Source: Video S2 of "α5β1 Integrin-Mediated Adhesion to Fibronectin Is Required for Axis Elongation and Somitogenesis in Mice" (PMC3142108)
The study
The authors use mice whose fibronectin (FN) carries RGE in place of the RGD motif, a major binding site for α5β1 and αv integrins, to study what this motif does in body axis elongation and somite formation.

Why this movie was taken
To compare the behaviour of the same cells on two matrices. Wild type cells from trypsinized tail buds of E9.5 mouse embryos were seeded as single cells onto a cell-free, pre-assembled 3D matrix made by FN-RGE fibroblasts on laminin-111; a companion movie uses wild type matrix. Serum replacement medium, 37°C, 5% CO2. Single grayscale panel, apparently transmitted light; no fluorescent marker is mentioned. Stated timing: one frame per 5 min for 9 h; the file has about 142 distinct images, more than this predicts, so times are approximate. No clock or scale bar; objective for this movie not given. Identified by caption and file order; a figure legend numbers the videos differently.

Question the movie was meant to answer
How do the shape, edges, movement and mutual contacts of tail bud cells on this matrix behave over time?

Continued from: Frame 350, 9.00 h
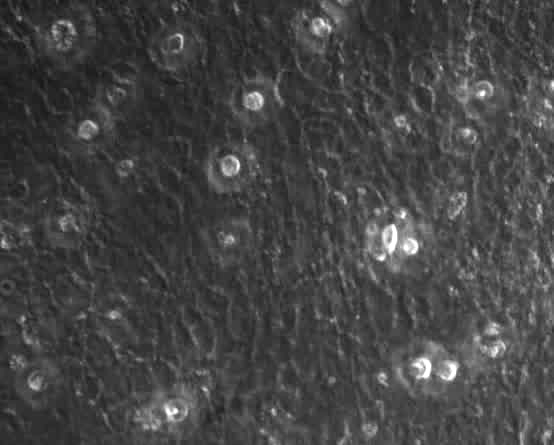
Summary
Tail bud cells normally use integrins to link fibronectin's RGD motif to actin, so that contraction becomes spreading and traction. Here wild type cells met FN-RGE fibrils on laminin-111. They started rounded and mostly solitary (0.00 h), and several rolled or drifted during the first hour, suggesting weak attachment. From 0.1 h onward their cortices cycled through lumps, lobes and corners, then rounded up, as expected for blebbing followed by actomyosin contraction.

Cell fates then diverged. Most cells stayed compact. The central cell and the cell beside the fragments lost their rounded outlines (2.84-4.02 h) and could be mistaken for dead, but faint, straight edges grew from both places from about 4.1 h. One band reached about five cell diameters by 6.7 h, and edges kept moving around the central pair until the end, so both cells probably flattened into thin processes. A small cell drifted in (5.4-5.8 h), slowed threefold and moved on until about 8.1 h. The cell near the top climbed about three diameters between 2.9 and 4.5 h and later left the field. The lower-right doublet pivoted repeatedly and appeared as three bodies by 6.94 h.

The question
Most cells on this matrix stay rounded, with unstable, blebbing edges (0.72, 2.84, 6.94 and 9.00 h), and broad profiles are usually withdrawn, as at 8.12-8.48 h. Spreading is rare, late and faint rather than absent: two cells near the central pair appear to make lasting processes from about 4 h. Movement is mostly wobbling, bursts of about a diameter or passive-looking drift. The central pair stays side by side, whereas other contacts pivot or loosen.

In the companion movie on wild type matrix, at least four cells are already spread with long, branched processes in the first image and keep remodelling, and a rounded one flattens between about 2 and 4 h, although many cells stay round there too. The contrast supports a role for RGD in prompt, strong spreading. It is one field per matrix, with different display contrast and unknown time since seeding, so cell health and matrix amount are not excluded.

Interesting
1. Two cells that seem to vanish leave moving edges that last for hours. They may spread thinly using laminin receptors or non-RGD fibronectin sites, or they may be pulling matrix strands. Confidence that the edges are real and arise at these cells is high; that they are cell processes, moderate. Membrane and fibronectin labelling, with blocking of α6 or αv integrins, would test this.

2. The small incoming cell slows from drift speed to about five diameters in 0.8 h (6.1-6.9 h) in the same direction, with pauses. Weak tethering during rolling and bleb-driven crawling both fit. Confidence in the displacement is high; in mechanism, low. Flow tracers and myosin II inhibition would distinguish them.

3. One central-pair cell becomes gradually narrower, from nearly round in the first hour to a lens almost twice as long as wide at 9.00 h, while thin processes gather around the pair. Cadherin contact or pulling by those processes might shape it, though tilt could contribute. Confidence is high for the shape change and low for the cause. Confocal imaging of N-cadherin and actin, with cadherin blocking, would help.

